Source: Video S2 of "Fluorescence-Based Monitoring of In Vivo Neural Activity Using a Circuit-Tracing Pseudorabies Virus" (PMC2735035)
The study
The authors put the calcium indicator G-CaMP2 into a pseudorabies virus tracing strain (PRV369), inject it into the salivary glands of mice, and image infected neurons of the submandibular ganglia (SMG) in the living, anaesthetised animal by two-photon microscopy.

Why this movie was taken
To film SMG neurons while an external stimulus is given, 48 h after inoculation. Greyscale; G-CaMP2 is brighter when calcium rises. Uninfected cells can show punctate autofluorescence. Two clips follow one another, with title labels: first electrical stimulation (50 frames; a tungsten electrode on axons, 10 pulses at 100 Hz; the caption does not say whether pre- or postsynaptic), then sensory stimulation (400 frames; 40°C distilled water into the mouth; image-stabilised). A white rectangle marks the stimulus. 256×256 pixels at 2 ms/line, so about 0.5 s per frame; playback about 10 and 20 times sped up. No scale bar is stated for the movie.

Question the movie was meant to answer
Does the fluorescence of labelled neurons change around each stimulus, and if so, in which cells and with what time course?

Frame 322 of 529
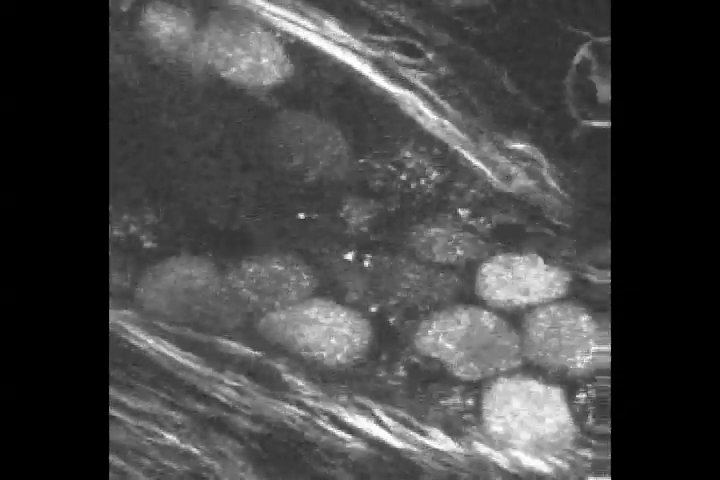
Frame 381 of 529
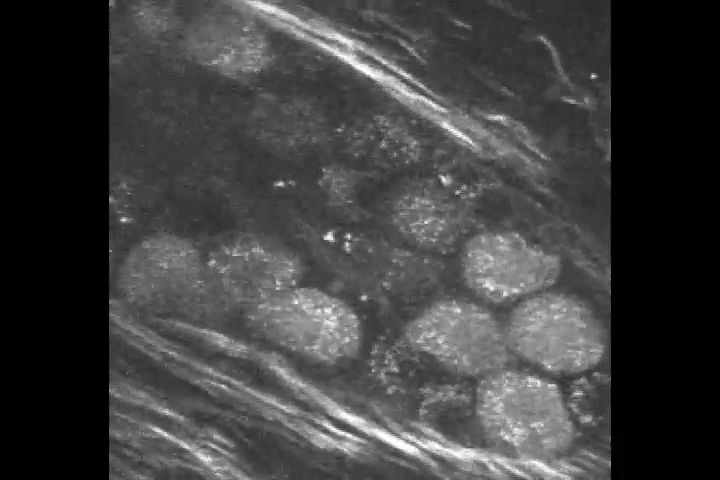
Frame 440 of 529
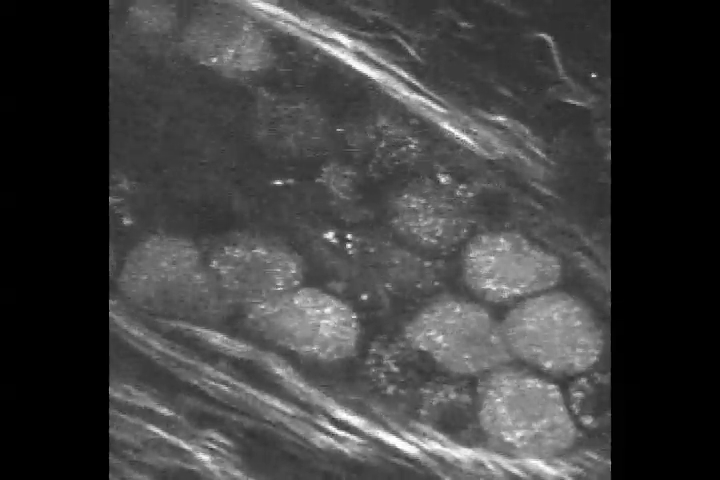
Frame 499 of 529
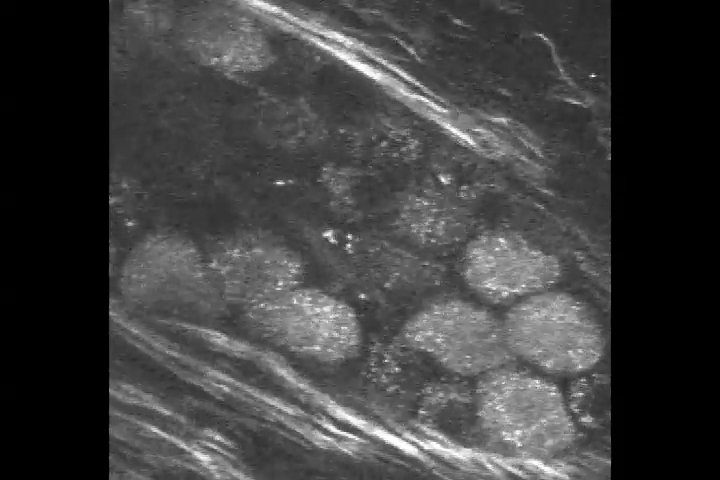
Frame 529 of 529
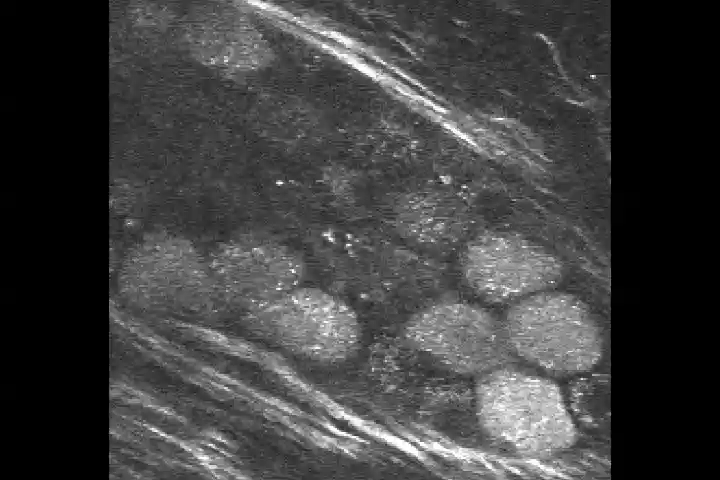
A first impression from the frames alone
The ganglion does not return to its old optical plane after the water: a round dark body and new speckled rims appear and stay. Seen: a small, sharp-edged dark round patch, well under half a soma across, lies just above the uppermost cluster neuron in frame 322. It is present in every later sampled view but not clear in any view up to 319. After the stimulus a speckled cell beside the lowest neuron gains a clear dark centre, a speckled crescent shows under the left-middle cluster neuron, the bright specks between cells regroup, and the hooked fibre at the margin opens out. The notes say the tissue settled back, but only its lateral position clearly did. Inference: a lasting axial shift is the simplest explanation, so brightness before and after frame 320 is not strictly comparable. A biological cause is possible: parasympathetic activation is known to dilate gland vessels and drive secretion, which could lift the ganglion or widen an unlabelled vessel. The dark body could also be an unlabelled cell or nucleus moved into the plane.

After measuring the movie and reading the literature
View of ganglion lastingly changed after mouth water
In one recording, when warm water was squirted into the mouse's mouth, the imaged ganglion jerked and then showed a lastingly different view of the same cells, most likely a slightly different depth; the 'new' dark body was already there.

Depth was not measured, and there is only one water trial, so the cause of the change is untested. What can be tested is whether the view changed, and it did.

The ganglion sits on a small platform while 300 ul of warm water is driven into the mouth. Averages before the water match each other (correlation 0.988), as do those after (0.98-0.99), but across it the value is 0.77-0.80 although lateral registration is restored to 0.2 px. Equal-sized blocks agree. The step is seen in 25 of 30 tiles even after local lateral matching, with its only strong minimum at frame 326, just after a lateral jolt peaking at 321. It does not reverse by frame 529. Only half of the bright specks are found again, and elastic lateral warping recovers little. A changed optical section, by depth or tilt, is the best explanation, about 85%. Soma outlines give weaker support: two methods agree on 3 of 8 cells, two larger and one smaller, and disagree on others.

The dark round body is not new. It is present in 3 of 3 pre-stimulus averages, partly covered by specks. Its width goes from 31-32 to 33-34.5 px and its contrast hardly changes. Its edge is not sharper afterwards; only its interior is more uniform. The speckled rims also exist before. Width changes with the rest of the field and then holds, with no recovery. Gland blood flow does rise on parasympathetic activation, but nothing here identifies a vessel; the body may be an unlabelled cell or nucleus.

Controls are limited. Three unstimulated clips and the electrical clip show slow drift at most. Later single-cell calcium events do not move the view. Water pressure, swallowing and secretion cannot be separated.

For the paper, baselines change by under 8%. Sustained responses in 3 of 8 labelled somata outlast the jolt. Four others brighten only during frames 320-325, when the tissue moves, so their amplitudes deserve caution; one does not respond.

The paper acknowledges movement and stabilisation. By eye, Figure 4B uses the later view without saying so. Axial shifts that survive lateral correction are a known artefact. This is an ordinary artefact with a useful caveat, not new biology.

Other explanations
(1) Widening of an unlabelled vessel or secretory swelling as the main cause of the dark-body change: about 5%. For: parasympathetic or muscarinic activation raises submandibular gland blood flow in mice (PMC2688250); the body is about 7-8% wider afterwards. Against: it pre-exists, 25 of 30 tiles change at the same time, and width then holds at 33-34.5 px to frame 525 with no recovery. Not tested: no lumen marker. As a contributor to the force that moved the tissue: about 10-15%.
(2) Lateral deformation of the tissue without a depth change: about 8%. Against: poor recovery by warping and speck turnover, poor local tile match. For: 5 of 30 tiles do match after local lateral shift, warping recovers part of the loss, and local flow is 2.6 px on average, 7.7 px at the 95th percentile.
(3) Bleaching or lasting calcium change: under 2%; cannot move fibres or specks; within-epoch brightness changes are 0-3.3%.
(4) Stabiliser or codec artefact: under 3%. Edge smearing at 321-325 and blockiness in 322 are real, but the change persists about 200 frames later.
(5) Infection remodelling: under 1%, too abrupt.

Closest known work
Nearest: PMC7318612 (passages opened): axial shifts of several microns in two-photon imaging alter signals and survive x-y correction. Same kind of artefact; differs in being awake mouse cortex, behaviour-linked and measured against a z reference. What is left as new is only that it probably affects this clip. PMC2735035 (source, opened): same movie, movement acknowledged, lasting change not stated. PMC8352588 (passages opened): in vivo submandibular gland imaging, holder used against breathing movement and x-y drift corrected; gland, not ganglion. PMC2688250 (passages opened): gland blood flow rises; no ganglion vessel imaging. PMC9992545 (passages opened): swallowing activates the mylohyoid in rats; makes swallowing plausible, no ganglion displacement shown. PMC4573454 (passages opened): geniculate imaging with oral stimuli; my motion words returned one unrelated passage, so uninformative. PMC13319780 (not opened, abstract opening): distilled water evokes swallowing in anaesthetised rats.

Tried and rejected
Measurements against my reading: (a) edge slope of the dark body is steeper before, so my first description of it as softer-edged before is withdrawn; (b) two soma-area methods agree in only 3 of 8 cells; (c) 5 of 30 tiles do not show the step; (d) non-rigid warping recovers a little; (e) 4 of 8 somata brighten only during motion-contaminated frames, so my first statement that strong transients outlast the jolt holds for 3 of 8 and not for the upper cluster cell; (f) one speckled cell falls 30% at frame 322. Rejected: 'dark body appears' (a dark-spot search scored it 0.107 before and 0.109 after); progressive dilation; pre-stimulus drift towards the new view, index flat to 321. Literature searches found no report of ganglion displacement after oral stimulation.

